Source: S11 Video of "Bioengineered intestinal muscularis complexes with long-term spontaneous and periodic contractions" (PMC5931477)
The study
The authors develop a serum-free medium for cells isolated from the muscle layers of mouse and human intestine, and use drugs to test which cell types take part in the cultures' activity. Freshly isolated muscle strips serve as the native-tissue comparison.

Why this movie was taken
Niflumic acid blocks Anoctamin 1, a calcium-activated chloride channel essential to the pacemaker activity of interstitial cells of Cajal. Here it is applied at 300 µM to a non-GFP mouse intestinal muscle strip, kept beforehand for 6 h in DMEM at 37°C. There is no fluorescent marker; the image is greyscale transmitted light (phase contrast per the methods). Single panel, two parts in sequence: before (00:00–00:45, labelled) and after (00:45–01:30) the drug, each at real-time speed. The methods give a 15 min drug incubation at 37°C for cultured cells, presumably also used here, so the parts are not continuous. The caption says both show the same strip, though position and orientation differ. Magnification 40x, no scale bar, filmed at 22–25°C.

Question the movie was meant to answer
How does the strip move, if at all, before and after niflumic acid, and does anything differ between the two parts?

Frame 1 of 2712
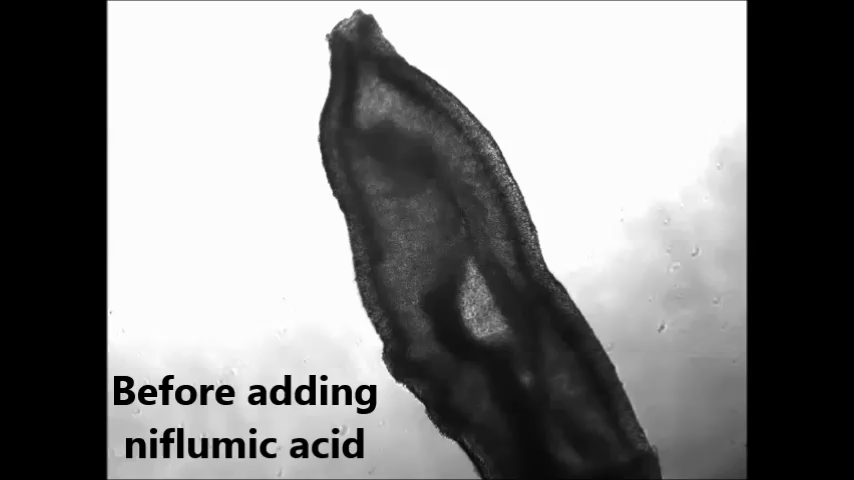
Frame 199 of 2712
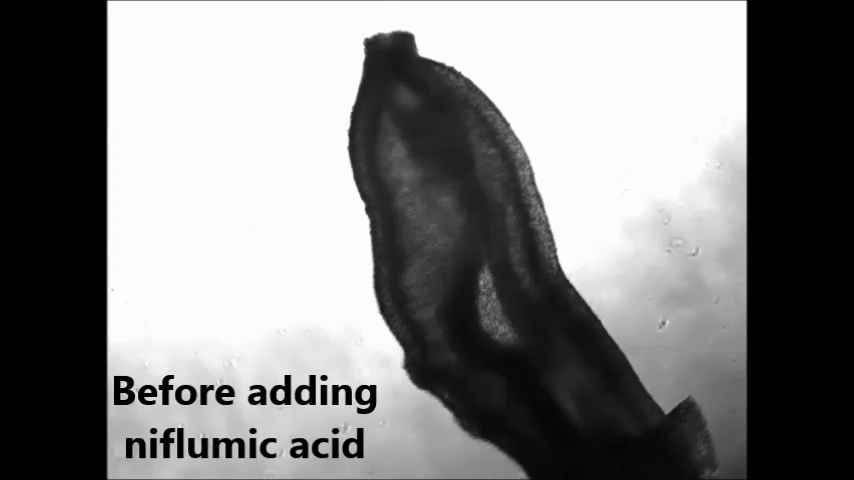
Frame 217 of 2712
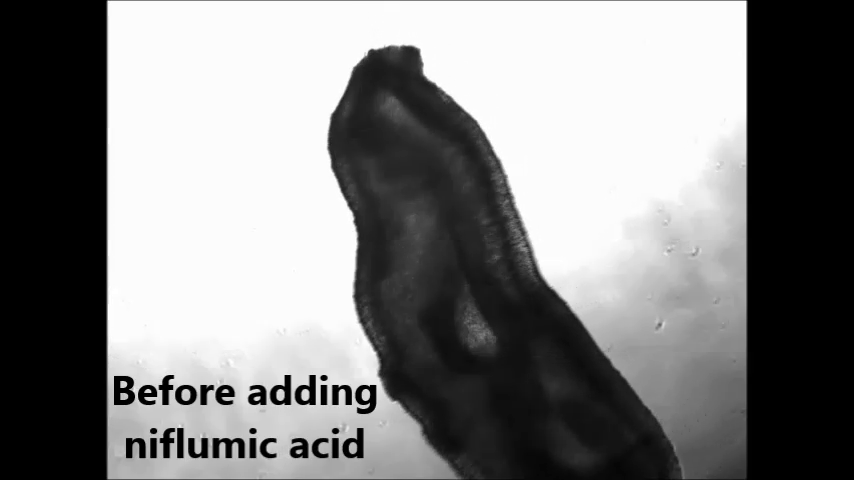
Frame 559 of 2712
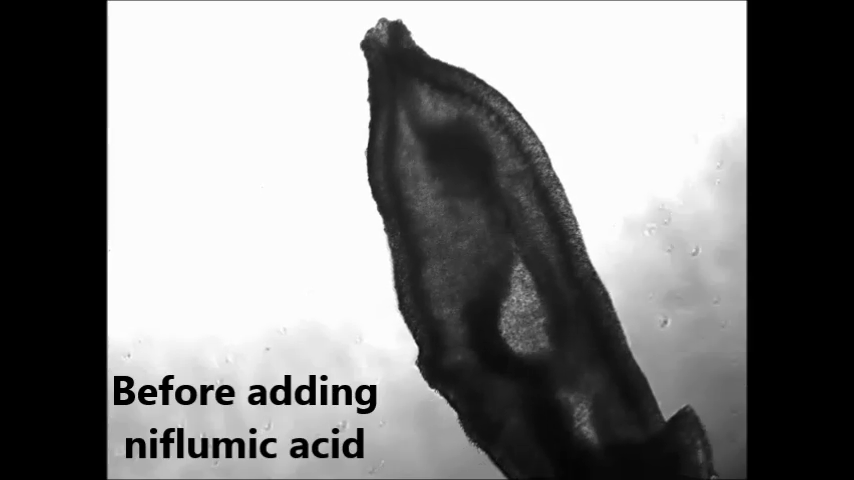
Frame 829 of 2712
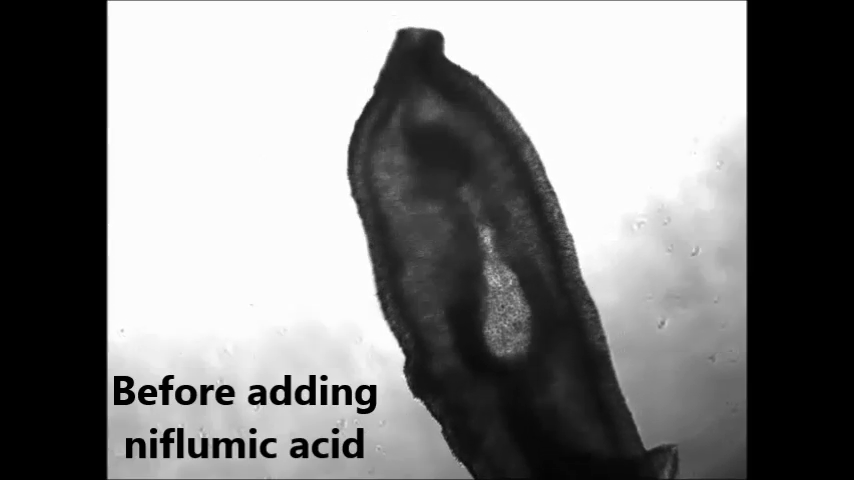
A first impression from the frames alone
Intervals between large contractions fall near whole multiples of the local 3.5 s window cycle. Seen (from the timed notes): large contractions begin near 6, 13, 27 and 38 s, so the gaps are about 7, 14 and 11 s. While the outline is quiet at about 20–28 s, the thin window lengthens roughly every 3.5 s. The gaps are close to 2, 4 and 3 local cycles. Inference: a pacemaker may keep running locally while only some cycles recruit the whole strip, so the irregular large contractions would be a skipped regular rhythm. Caution: there are only three gaps, the onsets are approximate, and chance agreement is quite possible.

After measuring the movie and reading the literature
Do large gut twitches skip a regular beat?
The four big tip contractions in this gut strip are spaced close to 2, 4 and 3 times 3.5 seconds, but the local "window" rhythm is only three pulses about 3.2 seconds apart, so 45 seconds of film cannot show that a hidden regular beat is being skipped.

The test this idea needs, large contractions falling at a fixed phase of the window cycle, came out against it. A clock set by the window's own peaks puts the four onsets at phases 0.29, 0.51, 0.91 and 0.17.

The large contractions themselves are real. In untreated mouse gut muscle, tip speed places all four at about 5.8, 13, 27.3 and 37.8 s, with gaps of 7.2, 14.3 and 10.4 s. These are close to 2, 4 and 3 times 3.5 s. But the thin window pulses only three times, at 21.2, 24.6 and 27.7 s, nearer 3.2 s apart. At 3.25 s the three gaps fit no better than chance (p=0.73), against p=0.007 at 3.5 s. Counting two more movements, at 0.8 and 30.3 s, also removes the match (p=0.23). The window follows the strip's projected area, and one of its three pulses coincides with a large contraction. It behaves like a fold opening and closing.

I looked for a better clock. Mid-strip strain had a 3.5 s component even with large contractions masked, and the four onsets fell at similar phases. This did not hold up: 0 of 5 bands in a second flow calculation agreed, and 0 of 6 signals aligned once 20-33 s was also removed, though little data was then left.

Other strips make gating plausible. Of six untreated strips, four show every beat at 3.0-3.5 s. Two alternate: one has nine large peaks each about two 2.29 s cycles apart, the other large peaks on about every second 4.6-5 s cycle in its later part. None shows irregular 2-4-3 skipping.

The paper plots a 3.34 s strip and a period histogram peaked in the 3 s bin, and S5 Fig shows the alternating strip. I found no plot or analysis of S11's pre-drug timing. The nearest known result, PMC7494877, describes waves that terminate every few cycles and waxing and waning amplitude in mouse intestine; slow waves bringing muscle to spike threshold is textbook.

Seen: four onsets, three gaps, three window pulses, and an integer match that depends on the chosen period. Untested: any pacemaker, cell type or coupling. Inferred: a 3-3.5 s rhythm in part of this one strip (about 65%) and phase-locked skipping (about 28%). A pinned strip filmed for minutes with calcium or voltage mapping would decide.

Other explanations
1. Chance agreement of three gaps: about 45%. For: p runs from 0.007 to 0.73 with the period used, and is lost when two more movements are counted. Against: tip onsets align at 3.55 s with p=0.019 (period 3-4 s) or 0.047 (2.5-5 s).
2. Several weakly coupled regions with different rhythms, occasionally adding up: about 27%. For: regions contract at different times (13 s mostly tip; 31.7 s mostly middle; 38.7 s all three) and fitted periods differ. Against: too short to separate close periods; only one strip.
3. One local pacemaker with gated cycles, the first reader's reading: about 28%. For: 2:1 alternation in 2 of 6 other strips. Against: as listed above; no independent clock found in S11.
4. The window signal is geometry (a fold opening and closing, its thin neck joining at the threshold): about 75%, compatible with 1-3. For: top edge jumps tens of pixels and area follows the strip. Against: no wall-thickness measure can separate local contraction from folding.
Duplicate frames and splices are rejected as the cause of the large contractions.

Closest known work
Nearest: PMC7494877 (opened, passages): in mouse intestine, every few waves terminates at weakly coupled points and contraction amplitude waxes and wanes. Same: a regular pacemaker with large, small and dropped contractions. Differs: intestine analysed by diameter maps. Left as new: only possible 2-4-3 skipping in one folded strip, which is not established.
PMC5931477 (opened, passages and figures): source; 3-3.5 s strip rhythm and, in S5 Fig, alternating amplitude; no skipped-cycle analysis.
PMC4740389 (opened, passages): coupled-oscillator model in which one of every few waves drops; includes a mouse diameter map.
PMC7817771 (opened, passages): slow-wave-rate contractions clustered into a minute rhythm; a much longer period.
PMC3168483 (opened, passages): review; slow waves bring muscle to spike threshold.
PMC4885742: attempted, not in the open collection.

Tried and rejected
ILK flow diverged on the saturated background. The first window tracker jumped to other bright areas and was replaced. TV-L1 flow supported a 3.5 s mid-strip line but 0 of 5 bands in a second calculation agreed, so I do not count it as shown. A surrogate joint p of 0.0015 is set aside: signal and mask were chosen after seeing the result; alignment alone has p=0.086 there. Random-time p values for other strips are not used, since period and peaks come from the same trace; only interval counts are. My first report called S8 (before 50 uM carbachol) a non-integer case from spectra; its trace shows about 2:1, so that is withdrawn. The post-drug part has 1% of blocks at 2.5-4 s but drifts and cannot test the claim. Cannot be run here: minutes-long recording, calcium or voltage mapping.

